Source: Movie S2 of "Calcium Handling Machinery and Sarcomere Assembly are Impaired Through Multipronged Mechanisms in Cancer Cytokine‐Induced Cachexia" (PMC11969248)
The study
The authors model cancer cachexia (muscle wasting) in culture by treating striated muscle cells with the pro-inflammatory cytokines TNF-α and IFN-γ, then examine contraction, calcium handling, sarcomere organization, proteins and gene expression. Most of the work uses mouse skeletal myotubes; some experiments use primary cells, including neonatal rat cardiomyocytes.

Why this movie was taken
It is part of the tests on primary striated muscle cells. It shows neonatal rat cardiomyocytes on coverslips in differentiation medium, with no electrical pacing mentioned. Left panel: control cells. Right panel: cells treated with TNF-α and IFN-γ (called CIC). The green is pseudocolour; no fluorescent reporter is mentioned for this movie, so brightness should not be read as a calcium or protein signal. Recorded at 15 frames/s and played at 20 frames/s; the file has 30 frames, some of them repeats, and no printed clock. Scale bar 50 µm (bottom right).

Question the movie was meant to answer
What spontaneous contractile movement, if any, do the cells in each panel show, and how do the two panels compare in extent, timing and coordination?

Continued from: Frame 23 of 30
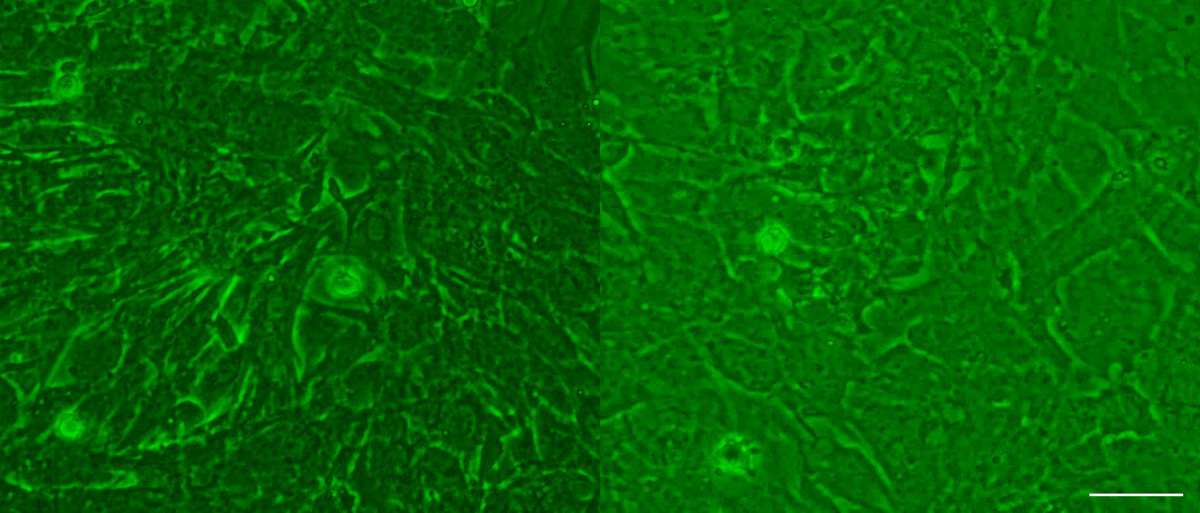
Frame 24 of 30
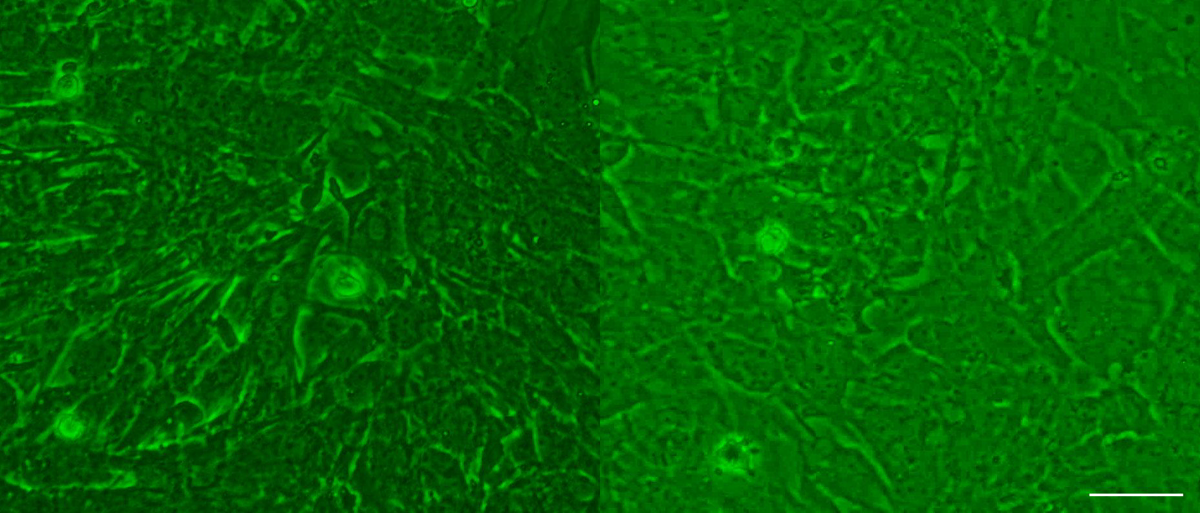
The control layer is relaxing from its third twitch, most of it within one frame (about 70 ms). The refractile particle moves about 2 µm away from the fan and the central cell's near corner springs back by about 2 µm, while the cell's rounded middle shifts only about 1 µm and its far edge less. The strip between the nearest ridge and the particle lengthens by about 1 µm but has not reached its resting length. The strip lengthens as the drawn-out corner retracts, which supports active shortening in the strip with passive stretch of the central cell.

Calcium is probably being cleared and cross-bridges are detaching, so stored elastic tension pulls the tissue back. The second group beyond the central cell and most smaller groups relax in step, with about 20 to 50% of their displacement left. One small group near the margin keeps about 60%, as it did at this stage of the first beat, so it may relax slightly later. The order of events matches the first beat closely, as expected if the same cells are driven each time.

The treated layer again shows no deformation.

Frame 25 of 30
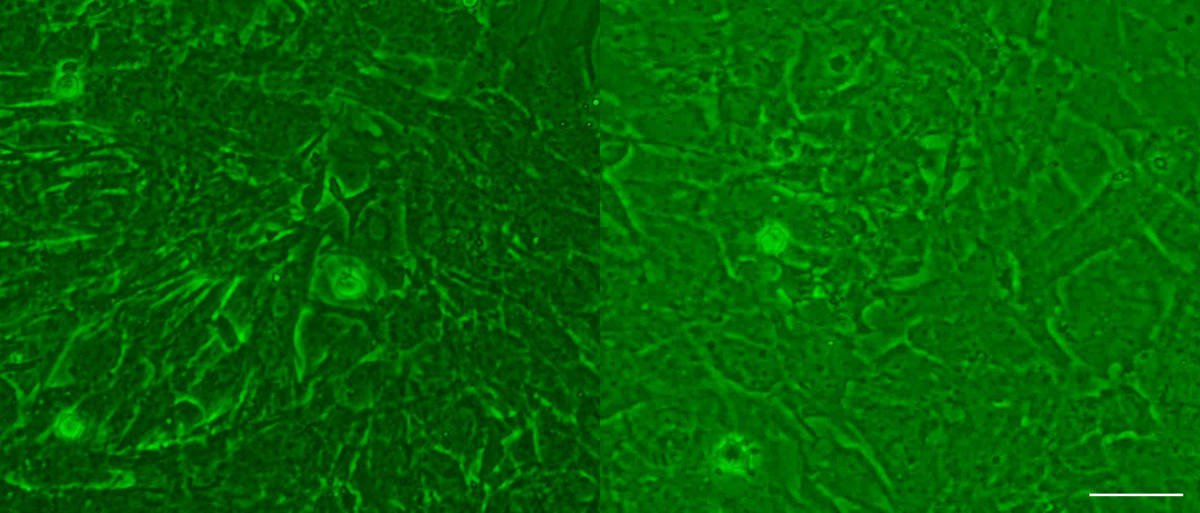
The control layer is still relaxing from its third twitch, but more slowly than in the previous step. The refractile particle moves about another 1 µm away from the fan, after a little over 2 µm in the frame before, so its roughly 3 µm excursion is nearly undone. The central cell's fan-side corner retracts by about 1 µm and its rounded middle shifts by about half that. The upper end of the border below follows slightly while its lower tip stays anchored. With the nearest ridge almost still, the strip continues to lengthen toward its resting length.

A large first step followed by a smaller one fits calcium clearance leaving fewer attached cross-bridges, while elastic recoil weakens as the stretched central cell nears its resting shape. The first beat also recovered over at least two frames, so the second beat's mostly one-frame return probably reflects when the camera sampled it.

The treated layer remains still through this relaxation.

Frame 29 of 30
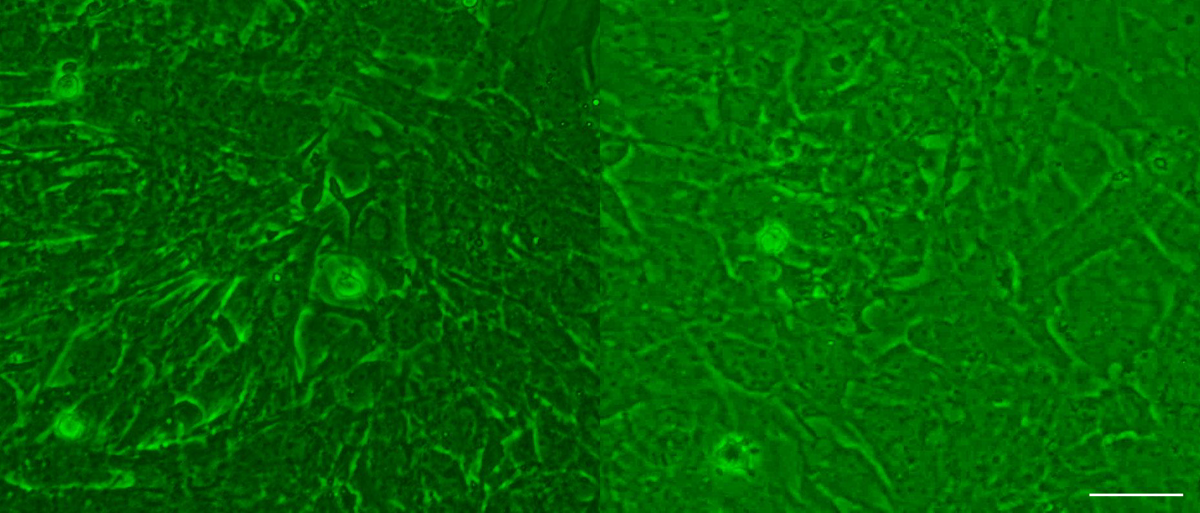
The control layer is at rest after its third twitch. The refractile particle, the nearby ridges, the central cell's edge, the anchored border and the second group beyond the central cell all hold their positions, so relaxation was nearly complete by frame 25. Elastic tension is probably balancing low cross-bridge force while pacemaking cells drift toward threshold. The onsets so far are eight and nine frames apart in the file, or six and seven if copied frames are left out. A regular fourth would therefore begin within the next few frames, and stillness until now fits that rhythm.

The treated layer has shown no twitch anywhere in its field through three control beats, about 1.9 s at most. There is thus no treated beat whose timing or coordination could be compared. In the control layer many separate groups twitch, so missing one unlucky patch is a less likely explanation. This fits TNF-α and IFN-γ suppressing spontaneous beating, but the failed step could be pacemaking, gap-junction conduction, calcium release or sarcomere force, and none is measured. Fewer myocytes in this field, beats slower than the recording, or movements too small to resolve also remain possible.

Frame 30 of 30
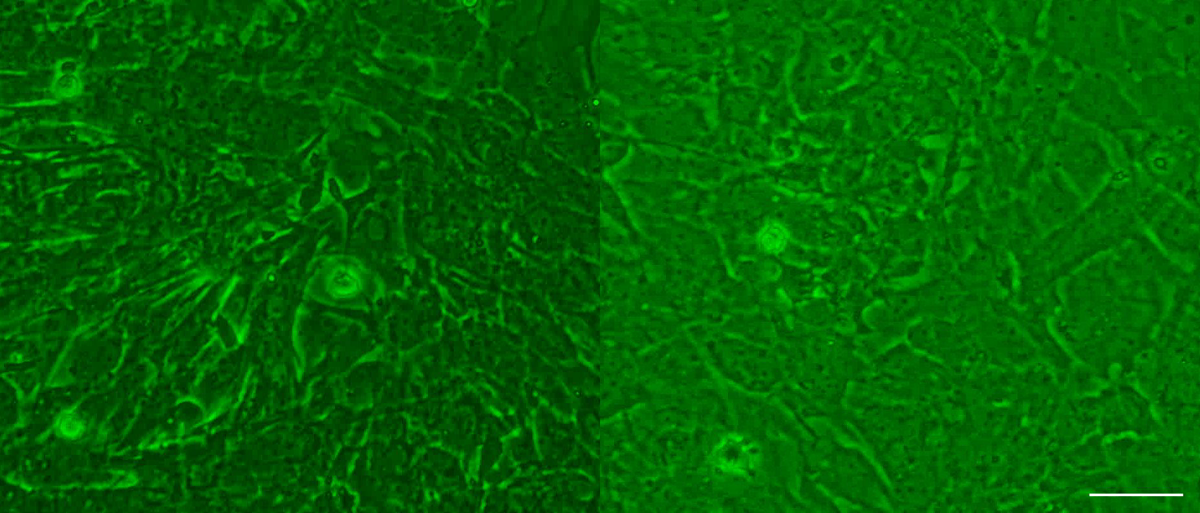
The control layer has begun a fourth spontaneous twitch, again across its separate groups at once. The refractile particle and the central cell's near corner shift about 3 µm toward the fan, and the upper end of the anchored border moves about 2.7 µm. The cells just above follow by about 2 µm. The central cell's rounded middle shifts about 2.5 µm, while its far edge and the border's lower tip hardly move, so the cell is again stretched. The nearest ridge ends move slightly more than 1 µm, as in the earlier beats. The second group beyond the central cell moves about 2 µm along its own axis, and each group repeats its earlier full displacement to within roughly 10%.

The fourth onset comes seven frames after the third. The three intervals are therefore eight, nine and seven frames, or six, seven and seven if copied frames are left out. The rate is about 1.9 to 2.3 beats per second and regular to about a frame. Repeated, simultaneous movement of separated groups fits one pacemaking source driving a coupled layer.

The treated layer remains without a twitch through a fourth control onset. This field therefore shows loss or absence of visible beating, rather than disordered beating, but the movie cannot identify the failed step.

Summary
Neonatal rat cardiomyocytes can generate their own beat: in such cultures pacemaking cells reach threshold, gap junctions spread excitation, calcium lets myosin shorten sarcomeres, and calcium removal with elastic recoil restores length. The control layer did this visibly. After initial rest, twitches first appear at frames 6, 14, 23 and 30, nominally 0.33, 0.87, 1.5 and 1.9 s. Five frames are copies of the one before (2, 11, 12, 21 and 22), so the intervals are eight, nine and seven frames, or six, seven and seven distinct ones. That is about 1.9 to 2.3 beats per second. Absolute times may be off by about a fifth, because the paper's myotube movie, paced at 1 Hz, twitches every 12 to 13 frames instead of every 15. At each beat roughly a quarter of the control field moved more than 1 µm, in several separate groups. The largest movement, about 3 µm, was between the central cell and the fan of ridges. The first three twitches relaxed within about 0.2 to 0.3 s; the movie ends during the fourth. Cells returned to nearly the same positions each time, so the beats were reversible. The treated layer stayed attached but showed no contraction. Calcium, voltage and force were not measured, so the mechanism is inferred.

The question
The control cells beat spontaneously, repeatedly and regularly to within about a frame. The beat is widespread: one group contracts at the inner end of the fan, another about 150 µm away beyond the central cell, and smaller ones near the margins, up to about 300 µm apart. They move in different directions, with nearly still tissue between some of them, yet start and relax within the same frames. This supports shared excitation over simple towing, although towing explains the central cell's motion. The treated cells show no visible beat through four control onsets, so they have no timing or coordination to compare. A coordinated local twitch larger than about 0.5 µm should have been visible over most of that field, and about 1 µm in its blankest areas. The movie answers clearly for these two fields: coordinated beating against no visible beating. It answers only partly for the treatment effect, because there is one field per condition, about two seconds of recording and no pre-treatment record. Rare or very small treated beats, or fewer myocytes there, remain possible.

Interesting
First, the central control cell is stretched as its neighbours shorten: its near corner moves about 3 µm while its far edge, about 40 µm away, barely moves. It may be a fibroblast or a weakly contracting myocyte. I am fairly confident of the stretch, not of the cell type. Calcium imaging followed by α-actinin and vimentin staining would test this.

Second, the treated layer is silent but still attached, with no visible shortening or detachment during recording. This suggests quiescence rather than gross cell loss, but not which step failed; confidence is moderate. Electrical pacing, then caffeine to release stored calcium, would help separate failed pacemaking from failed calcium release or force generation. Cytokine washout would test reversibility.

Third, separated control groups beat together with nearly the same displacement each time, as one pacemaking source driving a coupled layer would produce. Confidence is moderate for shared excitation and low for its origin. In other neonatal rat monolayers excitation travels at about 27 cm/s (PMC3564921), which would cross this field in one or two milliseconds, far below one frame. Fast voltage mapping could locate the origin, and a gap-junction blocker could test whether the groups then drift out of step.

